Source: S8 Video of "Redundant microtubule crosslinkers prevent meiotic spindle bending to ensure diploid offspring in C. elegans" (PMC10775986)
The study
The authors film female meiosis inside living, anaesthetised C. elegans hermaphrodites and remove microtubule-associated proteins, alone or together, to test what each does for the spindle and for chromosome separation. One of these proteins is ZYG-8, a doublecortin-family microtubule-binding protein that also has a kinase domain.

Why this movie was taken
It shows a worm carrying zyg-8(or484), a fast-acting temperature-sensitive allele, at the restrictive temperature (25°C in the caption; the methods say worms were held at 25°C for about 1.5 h, then filmed at 22°C). Green is GFP::Tubulin (spindle microtubules); red is mCherry::H2B (chromosomes). Single panel, single focal plane, spinning disk confocal, focus adjusted by hand. The methods give 5 s between image pairs; no clock or scale bar is seen in the two frames checked. Pixel size was 46 or 65 nm depending on the camera. The caption says metaphase through anaphase; whether the movie covers meiosis I, meiosis II or parts of both is not stated.

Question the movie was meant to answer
What do the shape and organisation of the spindle, and the chromosomes, do over time when ZYG-8 function is reduced?

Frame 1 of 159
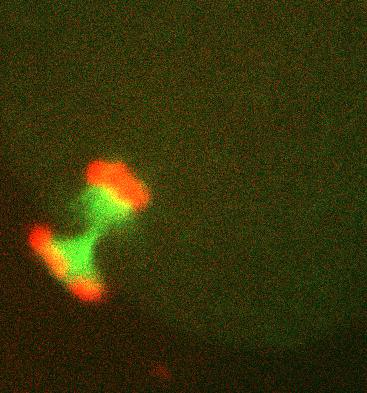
The C. elegans oocyte is completing a chromosome division, probably anaphase I, because the two H2B-marked chromosome sets are already well apart and tubulin-rich microtubules fill the space between them. Oocytes lack centrosomes, so microtubules form around the chromosomes and motors and crosslinkers sort them into two poles. In normal anaphase, the spindle shortens against the cortex, then microtubules between the chromosome sets lengthen and slide, pushing the sets apart. One set is discarded in a polar body. After meiosis I, the retained set must build a second spindle.

The outer set lies flat against the cortex, where the faint cytoplasmic signal of the egg falls away, while the inner set faces it as a broad plate. Microtubules fan out beneath each set but narrow to a thin stalk between them, probably because the polar body's contractile ring is squeezing the bundle; the ring itself is unlabelled. Little tubulin lies on the far side of either set, as expected for late anaphase in these oocytes.

ZYG-8 binds microtubules and probably stabilises or helps organise them. With its function reduced, this oocyte has still separated two chromosome sets. If this is meiosis I, the next test is whether the inner set can build and hold a bipolar spindle.

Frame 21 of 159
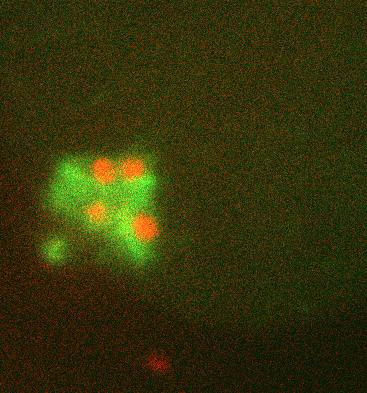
The oocyte is moving from anaphase I into building a second spindle, which supports the earlier meiosis I reading. The retained H2B-marked plate resolves early into round bodies, probably individual chromosomes, each a pair of sister chromatids. Four now lie well apart in this plane, of the six expected. The microtubules between the sets lose their tight stalk, leaving a shrinking tubulin patch near the cortex, probably a remnant of the anaphase midzone or midbody. Meanwhile tubulin spreads from beneath the retained set into a broad mass around and between the chromosomes, probably through new assembly near chromatin and reuse of old microtubules.

The mass has several brighter corners, perhaps nascent poles, but no clear two-pole axis, and the chromosomes are not aligned. Wild-type oocytes also pass through a multipolar stage, so this is not yet a ZYG-8 defect. The outer set blurred and left the focal plane, so its fate is unknown.

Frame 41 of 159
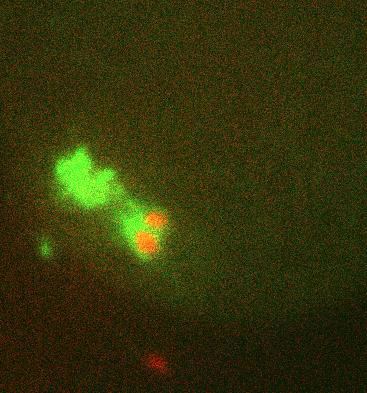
The oocyte's multipolar microtubule array is consolidating into two unequal clusters, but it is not yet a spindle with chromosomes aligned between two poles. The array first keeps its several corners. Its cortex-side arm then shortens and the middle thins, until a dense, lobed microtubule cluster is joined to a smaller one only by weak tubulin signal. Motors and crosslinkers are probably gathering scattered bundles into local foci, while too few stable bundles link them.

Two H2B-marked bodies sit on the outer side of the smaller cluster; those beside the larger one fade from view, probably by leaving the focal plane, so it may not be chromosome-free. This is unlikely to be anaphase II, because no aligned plate came first.

Weak mid-spindle connections would fit reduced ZYG-8 function, but a tilted spindle or a passing assembly stage could look similar in one plane. The midzone or midbody remnant keeps shrinking, consistent with microtubule disassembly after anaphase I.

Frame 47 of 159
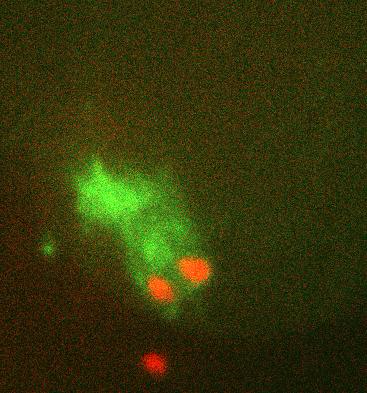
The oocyte's microtubules still form one long array, with whole chromosomes gathered at its two ends instead of aligned in the middle. As the focal plane shifts, four H2B-marked bodies come into view around the larger tubulin cluster, then fade as the pair at the far end returns. Four plus two matches the six sister pairs expected after meiosis I. This is probably an uneven split of unseparated chromosomes, since anaphase II should give six at each end, although other planes could hide more.

Broad tubulin signal spans the gap in the deeper and shallower planes, so the earlier weak connection was partly a focus effect. The two groups move apart: the far pair ends about 30% farther from two of the four within 15 s, and the gap still grows slightly while all six are in one plane. So the array probably lengthens, although tilt could exaggerate this. ZYG-8 loss is known to give over-long oocyte spindles and excess outward force (PMC11398696), which fits sliding that carries chromosomes apart with the ends.

Up to three small tubulin-free H2B bodies lie outside the egg. One was already there in the first frame, before the outer anaphase set had been cut off, so they are not first polar body chromosomes; they are probably sperm nuclei or other maternal nuclei.

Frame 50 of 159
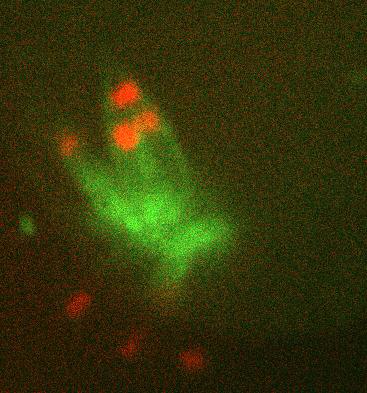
The oocyte's second-division array is now clearly branched, with chromosomes riding at the tips of its microtubule arms rather than lining up between two poles. As focus moves to another plane, four H2B-marked bodies appear at the end deeper in the egg: three share one arm and the fourth sits alone on a second. One of the far-end pair shows briefly, then blurs away, so the four-plus-two split holds.

Tubulin is densest between the two chromosome groups and forks again at the far end, which weakens my earlier idea of too few microtubules in the middle. More probably, bundles are plentiful but not gathered into two stable poles, so outward sliding or motor-driven transport leaves chromosomes on separate arms. Fainter microtubules flank the group of three, suggesting lateral contact. Reduced ZYG-8 could cause this, though 15 s of mostly focal change cannot show how the arms formed.

The three tubulin-free H2B bodies outside the egg return with this plane and keep their places, as expected for nuclei that do not belong to this oocyte.

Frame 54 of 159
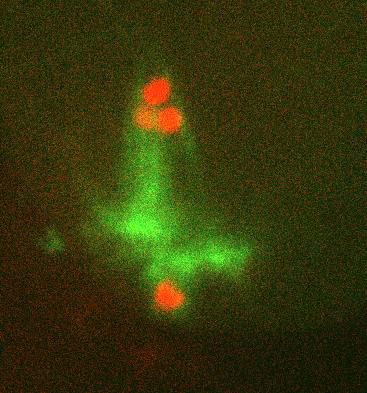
The oocyte's second-division array is branched in depth as well as sideways, and it does not visibly lengthen over these 20 s. As focus steps through it, the lone chromosome sharpens at the end of its own microtubule arm while the group of three blurs. The group then returns on a separate bundle, along with a chromosome at the cortex-side end. These opposite ends stay about the same distance apart, and the array and midbody remnant shift together, so the displacement is probably drift or refocusing.

The arms converge on dense tubulin between the chromosome groups, while one side branch ends with no visible chromosome in this plane. Such branching is harder to explain by tilt alone, and fits microtubules that bundle but are not gathered into two stable poles, plausibly because ZYG-8 function is reduced. The dense middle could be an anaphase-like overlap zone or a shared pole; tubulin alone cannot show microtubule polarity.

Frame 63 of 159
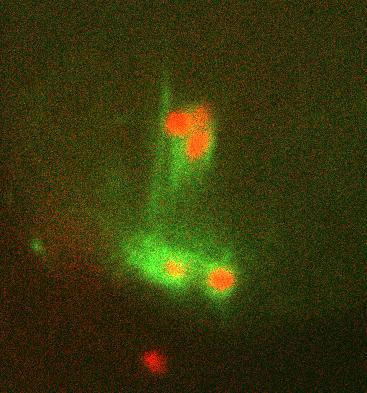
The oocyte's chromosome groups are drawing closer instead of separating further, which counts against anaphase II-like sliding at this stage. Over about 45 s, the group of three moves toward the cortex while the lone cortex-side chromosome moves inward, even measured against the midbody remnant, and becomes wrapped in dense tubulin. Microtubules may be shortening or motors gathering the arms inward, although an array tipping in depth could also shorten the distance in this plane.

A second H2B-marked body now sharpens near the end of the side branch, so that arm I took to be possibly empty probably carries the other member of the cortex-side pair.

Microtubules beside the group of three resolve into separate bundles, and one thin bundle extends well past the chromosomes. This supports lateral contact and poorly gathered ends, plausibly from reduced ZYG-8. The middle looks sparse at the end but was dense 10 s earlier, so focus probably explains that.

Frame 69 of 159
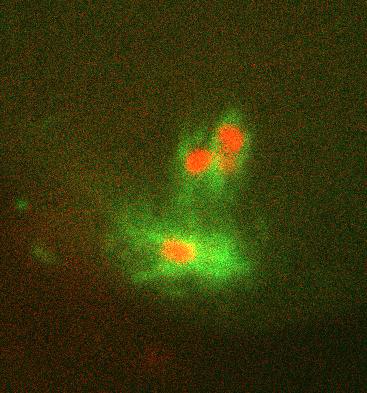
The oocyte's second-division array keeps contracting, so the chromosome groups continue to converge. The gap shrinks by about a quarter in the first 20 s, then holds. The group of three moves toward the cortex while one cortex-side chromosome moves inward, and the midbody remnant shifts too little to explain both as drift. Microtubule shortening or inward-pulling motors are probable causes, but tipping in depth could still contribute.

The contraction does not align the chromosomes. The inner group stays together beside its own bundles, and its members seem to turn around one another, partly through refocusing. The other cortex-side chromosome fades together with the H2B body outside the egg as focus changes, so it was probably not lost. Microtubules again bridge the groups, supporting focus as the reason the middle looked sparse. The cortex-side tubulin remains broad and many-cornered around its chromosome rather than tapering to one pole, consistent with poor pole organisation when ZYG-8 function is reduced. The thin bundle beyond the group disappears, through disassembly or loss of focus.

For one frame, a broad tubulin-free H2B mass comes into view beside the midbody remnant, where the outer anaphase set had been. This is the best candidate for the first polar body.

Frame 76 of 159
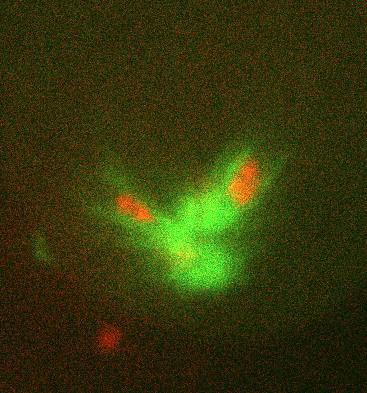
The oocyte's second-division array still has several arms, now seen converging on dense microtubules at the cortex-side end. For about 25 s the inner group keeps edging toward the cortex-side chromosome, closing roughly a tenth of the gap, so contraction continues slowly. Focus then shifts, as a returning H2B body outside the egg shows, and the fading of two chromosomes there is probably optical.

The new plane reveals a separate arm carrying an H2B-marked body, perhaps the lone chromosome seen earlier or the second cortex-side one. It is elongated along its microtubules, as would be expected if its two sister chromatids lay along the bundle, though two overlapping chromosomes could look similar.

Faint microtubules continue past the chromosomes on both arms, so I should correct my description of chromosomes at arm tips: some sit partway along. The thin bundle beyond the inner group also returns, making focus loss its likelier earlier fate. Lateral bundles and a hub without two opposing poles fit poor pole organisation under reduced ZYG-8.

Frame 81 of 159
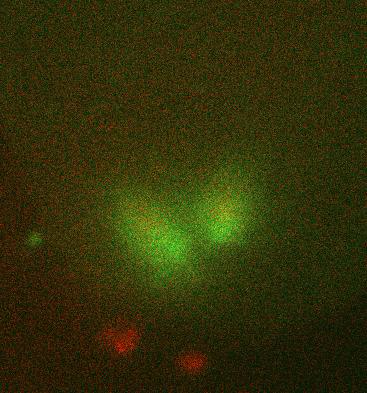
The oocyte's second-division array holds its branched form, and the stepping focus now lets its chromosomes be assigned to arms. In the plane where the H2B body outside the egg fades, probably two H2B-marked bodies sit inside the dense cortex-side tubulin and another lies partway along the inner arm, while the side-arm body blurs. That body is therefore probably the earlier lone chromosome, and the cortex-side pair stays in the hub. With the two-lobed inner group, the total is about six, arguing against chromosome loss.

The side-arm chromosome lies lengthwise in its bundle, with a small tubulin focus beyond it. This hints at microtubules on both sides, perhaps a miniature spindle whose other pole is the hub, which would fit failure to gather arms into one bipolar spindle with reduced ZYG-8. One bent spindle could look similar.

Both arms' chromosomes edge toward the cortex while the midbody remnant does not, so slow contraction probably continues. The final dimming is not disassembly: two H2B bodies outside the egg sharpen as focus leaves the array.

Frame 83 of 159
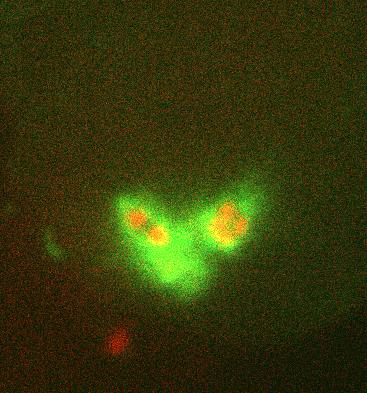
The oocyte's second-division array keeps its branched form: two chromosome-carrying arms meet at a dense microtubule hub nearest the cortex. As focus returns, tubulin and H2B signals recover within about 5 s and then barely change, confirming that the previous dimming was optical.

One arm carries two round H2B-marked bodies in single file, where one elongated body lay before. They may be two chromosomes, or the sister chromatids of that one chromosome resolving along the arm. The other arm holds a compact group of three to four lobes, with tubulin visible among them, probably because this bundle tilts toward the viewer and microtubules run between the chromosomes. The hub shows only weak H2B signal in this plane, so the pair placed there earlier has probably gone out of focus.

Tubulin continues beyond the chromosomes on both arms. They could be two poorly gathered half-independent spindles sharing a pole, or one bipolar spindle bent at the hub. zyg-8(or484) spindles at 25°C are known to be long, bent and sometimes multipolar in both meiotic divisions (PMC11398696). An overlap zone at the hub remains possible.

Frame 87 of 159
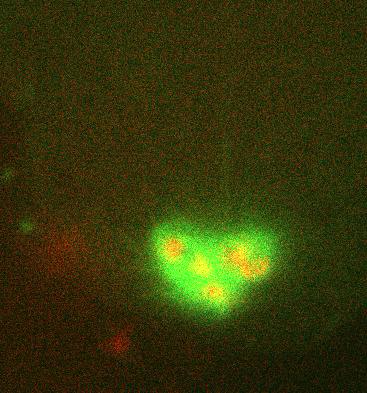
The oocyte's two chromosome-carrying arms close toward one another, so the second-division array becomes compact, triangular and brighter. Tubulin progressively fills the notch between the arms, and the faint microtubules extending beyond the compact chromosome group shorten or leave focus. In normal oocytes, microtubule number nearly doubles as the spindle shortens into early anaphase (PMC8225387), so this compaction could be the start of the metaphase-to-anaphase change rather than a ZYG-8 effect. Tipping in depth could contribute.

The two bodies in single file move apart along their arm, their spacing growing by almost half in 20 s. If they are sister chromatids, sister separation has begun; two chromosomes shifting independently would look similar.

A hub chromosome flickers and then sharpens, as expected for a pair hidden by focus. With the two single-file bodies and about three in the group, bodies now lie in the hub and along both arms. The group opens into a bent row, but no straight common plate forms. This fits a spindle bent at the hub as well as one with several poles.

The array's final jump relative to the H2B body outside the egg takes only 5 s and comes with refocusing, so its cause is unclear.

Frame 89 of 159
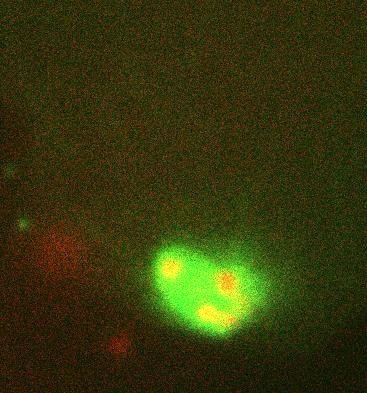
The oocyte's compact second-division array shifts toward the cortex almost as a unit. All three H2B-marked sites move together, mostly in the first 5 s and more slowly in the next 5 s. The tubulin dots at the egg edge and the diffuse H2B mass beside them, probably the first polar body, move only slightly, and the small H2B body outside the egg stays put. The array therefore moves within the egg, rather than the whole egg moving. Cortical pulling or cytoplasmic flow could carry it. In normal oocytes dynein moves one spindle pole to the cortex at anaphase (PMC11288632), but nothing here reports dynein. A tilted array crossed by a changing focal plane could still mimic some of the shift.

The spacing between the sites shrinks only slightly, so there is little new contraction. A second H2B body appears beside the hub chromosome, while the inner member of the single-file pair and the outer part of the group fade, probably through focus.

Chromosomes now sit at three sites around a broad, dense microtubule core. Control oocytes in this study also shorten to a bright, rounded spindle with chromosomes near its margin, so this compact outline alone does not show a pole defect.

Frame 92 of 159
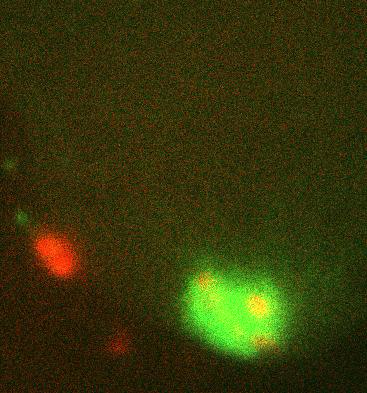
The oocyte's compact second-division array keeps travelling along and toward the cortex, fastest in the last 5 s. All three H2B-marked sites move together, and their spacing hardly changes, so no further contraction or separation is evident. The tubulin dots at the egg edge move much less than the array. Sliding of the whole egg therefore cannot explain most of this transport, and tilt plus refocusing is a weak explanation for so large a shared displacement. Cytoplasmic flow or pulling toward the cortex remains possible.

Focus brings up a bright, two-lobed, tubulin-free H2B mass at the egg edge, touching the line of tubulin dots left near the first division. This is most probably the first polar body. The small H2B body farther outside does not move and was present before this polar body formed, so it is a different structure.

One hub chromosome fades while its outer neighbour sharpens and then dims, probably as focus moves. Chromosomes still ring a dense microtubule core without a straight shared plate, but the rounded outline also fits a normally shortened spindle seen at an angle.

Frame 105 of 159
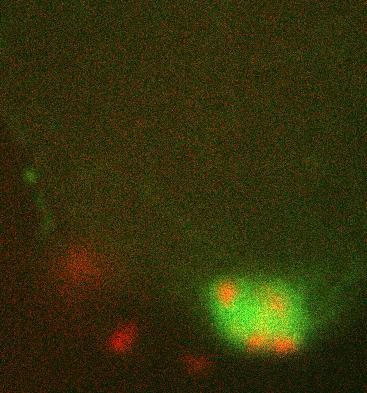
The oocyte's second-division array stops travelling and settles against the cortex, with its chromosomes now in two facing pairs. Two H2B-marked bodies lie on the inner side and two side by side at the cortical margin, with tubulin between. This is how an early anaphase II spindle would look, and control oocytes in this study also separate chromosomes inside a shortened, rounded spindle. The distance between the pairs stays nearly constant, however, so separation is not yet seen as movement, and the inner bodies are still far apart.

Most of the shift occurs in the first 40 s. The tubulin dots at the egg edge and the large H2B mass, probably the first polar body, move by about the same amount, while the small H2B bodies outside stay put. So this part is mainly the egg and its polar body moving past outside nuclei, rather than spindle transport.

Tubulin signal in the array falls by nearly half over about 65 s while the cytoplasmic tubulin signal barely changes and several chromosomes stay sharp. Bleaching or focus alone is therefore unlikely, and microtubules are probably being lost, as normally follows early anaphase. No common plate was clearly seen first, which may reflect reduced ZYG-8 or the viewing angle.

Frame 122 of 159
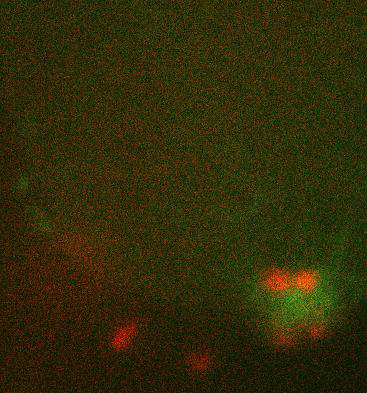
The oocyte is entering anaphase II movement: its two facing chromosome groups tighten and then begin to part, with microtubules between them. For the first 30 s the two inner H2B-marked bodies draw together into a short row opposite the cortical pair, straightening the spindle's two sides into one main axis. The groups first come slightly closer, then part by about a fifth over the last 20–30 s, although tilt could exaggerate so small a change. Anaphase can therefore proceed without a clear straight plate having been visible.

Tubulin signal dips sharply around 20–35 s, partly recovers as focus returns, then keeps falling. The cytoplasmic tubulin signal is steady and the inner H2B bodies stay bright, so neither bleaching nor focus explains the overall decline. Microtubules are probably being lost, as in normal oocyte anaphase.

An H2B strand briefly links the groups along one side, perhaps lagging or bridged chromatin, plausibly from poor organisation under reduced ZYG-8; overlap could mimic it. The array also drifts along the cortex while the tubulin dots at the egg edge do not follow, so whole-egg sliding cannot explain this movement.

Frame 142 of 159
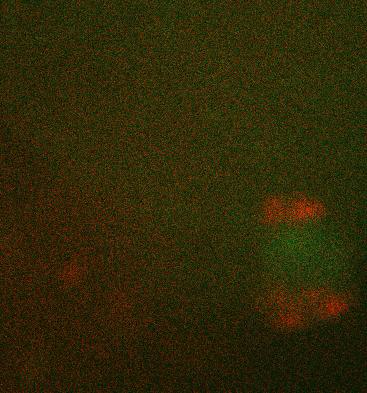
The oocyte is now clearly in anaphase II, its two H2B-marked chromosome sets moving to roughly twice their earlier distance in about 100 s. Separation in the second half of this time is about a third slower, and it is too large and steady for tilt alone to explain. The outer set stays near the cortex while the inner set does most of the travelling, into the egg. A broad tubulin array lengthens between them, with little beyond either set, so microtubules are probably elongating and sliding in the middle. In normal C. elegans oocytes such inter-chromosomal microtubules are thought to push the sets apart (PMC5684144).

The tubulin signal thins as the gap widens, perhaps by disassembly or spreading, though bleaching and focus may add. No polar-body stalk has formed.

The inner set is a fairly even row, but the outer one is ragged, with staggered bodies and diffuse H2B on its midzone side, perhaps lagging chromatin or chromosomes at other depths. No strand now spans the gap, so the earlier bridge either resolved or was overlap. Poor early organisation under reduced ZYG-8 thus did not block segregation, although equal shares cannot be confirmed.

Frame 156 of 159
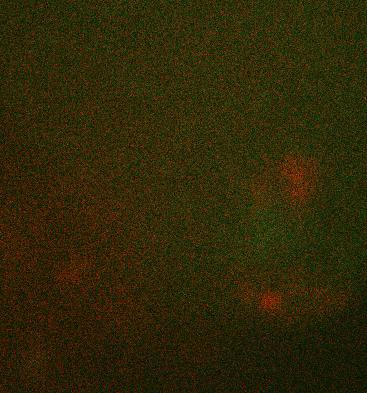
The oocyte continues anaphase II, but separation is slowing. The gap between chromosome sets grows by only about 15% in about 70 s, most of it in the first half. The inner set does nearly all the travelling, into the egg. Late on, both sets shift inward together, so part of that later movement is drift rather than separation. The midzone tubulin keeps thinning and ends as a faint, narrower patch, probably because microtubules disassemble as sliding ends, although bleaching and focus could contribute.

The inner H2B-marked row breaks into a small and a large body. The large one leads, then stretches along the separation axis while the small one fades, probably out of focus. Microtubules may be pushing chromosomes unevenly, plausibly from poor midzone organisation with reduced ZYG-8, but tilt could mimic this. In the outer set, one compact body remains beside a diffuse cortical band, probably out-of-focus chromosomes. No polar-body stalk is visible, so extrusion of this set remains unproven.

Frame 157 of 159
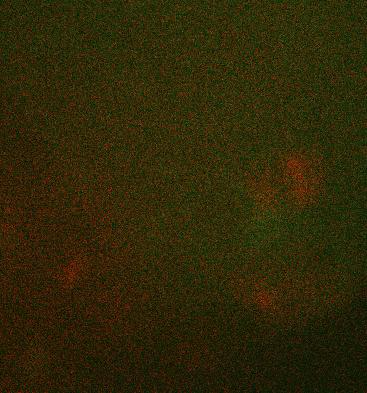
Anaphase II separation has nearly stopped in this oocyte: over this 5 s step the gap between the H2B-marked sets changes by no more than the noise. The faint midzone tubulin also stays in place, so microtubules are probably no longer pushing the sets apart appreciably, although one interval cannot show that sliding has ended.

The changes within the sets are probably focal. The smaller inner body becomes a little clearer again, which supports focus rather than chromosome loss as the reason it faded. The larger inner body resolves into two lobes along the separation axis, so what I described as stretching may instead be neighbouring chromosomes at staggered positions. That uneven inner set would fit poor organisation under reduced ZYG-8, but tilt remains possible. At the cortex, the compact body and the diffuse H2B band beside it both dim, and no polar-body stalk is visible, so the outer set's extrusion remains unproven.

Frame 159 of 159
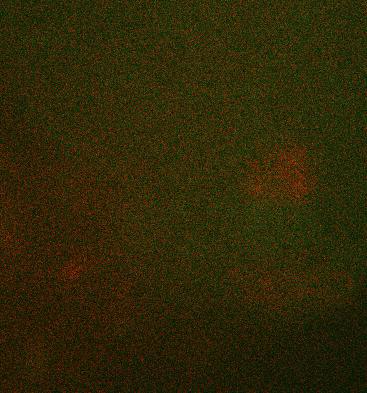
Anaphase II separation has stalled, or nearly so, as the movie ends. The H2B-marked sets do not move measurably farther apart over these 10 s, and the small apparent narrowing at the end is unreliable because the outer set blurs. The midzone tubulin is barely above the cytoplasmic signal, so few microtubules probably remain to push, although focus and bleaching also dim it.

The outer set briefly sharpens into a compact body with H2B on either side along the cortex, then blurs again as the inner set's smaller part returns. This opposite change fits a tilted division crossed by a moving focal plane, and confirms that the diffuse cortical band was out-of-focus chromatin.

No polar-body stalk appears, so second polar body extrusion is unproven. In this oocyte, reduced ZYG-8 accompanied a prolonged, branched array without a clear metaphase plate, yet two chromosome sets still separated. Whether they are equal remains unknown.

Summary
Oocytes lack centrosomes, so microtubules assemble around chromosomes and motors and crosslinkers sort them into two poles. Times assume 5 s per frame. At the start, this oocyte is finishing what is probably anaphase I: two chromosome sets lie apart, joined by a pinched midzone. By about 100 s the retained chromosomes have resolved into separate bodies amid new microtubules. From about 200 to 265 s they occupy different ends of a long, branched array that first lengthens. The array then contracts, mostly from 265 to 340 s. At 410 s it is V-shaped, with chromosomes on both arms of a dense hub; by 430 s it is compact and bright, and two bodies on one arm have moved apart. It then shifts to the cortex, and by about 470–520 s inner and cortical chromosome pairs face each other while tubulin falls. The groups begin parting around 575–605 s. The gap roughly doubles over the next 100 s, then stalls by about 790 s. Second polar body extrusion is not seen.

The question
The movie answers this partly. With ZYG-8 function reduced, the second-division array is long and branched (frames 47–54), then V-shaped (frame 83), and no clear metaphase plate appears. Chromosomes nevertheless form two sets that separate (frames 122–142), so this oocyte can segregate chromosomes despite poor organisation, though equal shares cannot be confirmed. Either several poorly gathered poles or one spindle bent at its hub could give these shapes; zyg-8(or484) spindles at 25°C are known to be longer, more bent and sometimes multipolar in both divisions (PMC11398696). The later compact, rounded shape (frames 89–105) is not itself abnormal, because the study's control spindle also shortens to a bright, rounded form before chromosomes part. Another zyg-8(or484) movie of the study shows an orderly bipolar spindle with facing rows, so the defect varies. One focal plane with changing focus, and no control movie of second-spindle assembly, limit the conclusion.

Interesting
1. Chromosome groups move apart to opposite ends of the array, then converge before anaphase II (frames 42–69). Outward sliding forces may act early and inward forces or shortening later; ZYG-8 loss is known to release outward force (PMC11398696). I am moderately sure of the movements, less of the cause, since tilt could contribute. Fast volumetric imaging with pole markers, with and without KLP-18, BMK-1 or dynein, would test it.

2. Two facing groups emerge within the compacting bright array (frames 83–105), before its tubulin has faded. Sister separation may have begun while the spindle was still bent, or a bipolar spindle may have been hidden by tilt. I am fairly sure of the sequence, unsure of the explanation. Volumetric imaging with an anaphase marker, such as separase or AIR-2 relocation, would time both events.

3. The array moves to the cortex while the probable first polar body and the tubulin dots at the egg edge hardly move (frames 87–92); later, array, polar body and dots shift together (frames 92–105). The first movement is probably pulling or flow inside the egg, the second movement of the egg itself. Small H2B bodies outside the egg, present since the first frame and probably sperm or other maternal nuclei, stay put throughout. Tracking yolk granules and the plasma membrane, and depleting dynein, would test this.

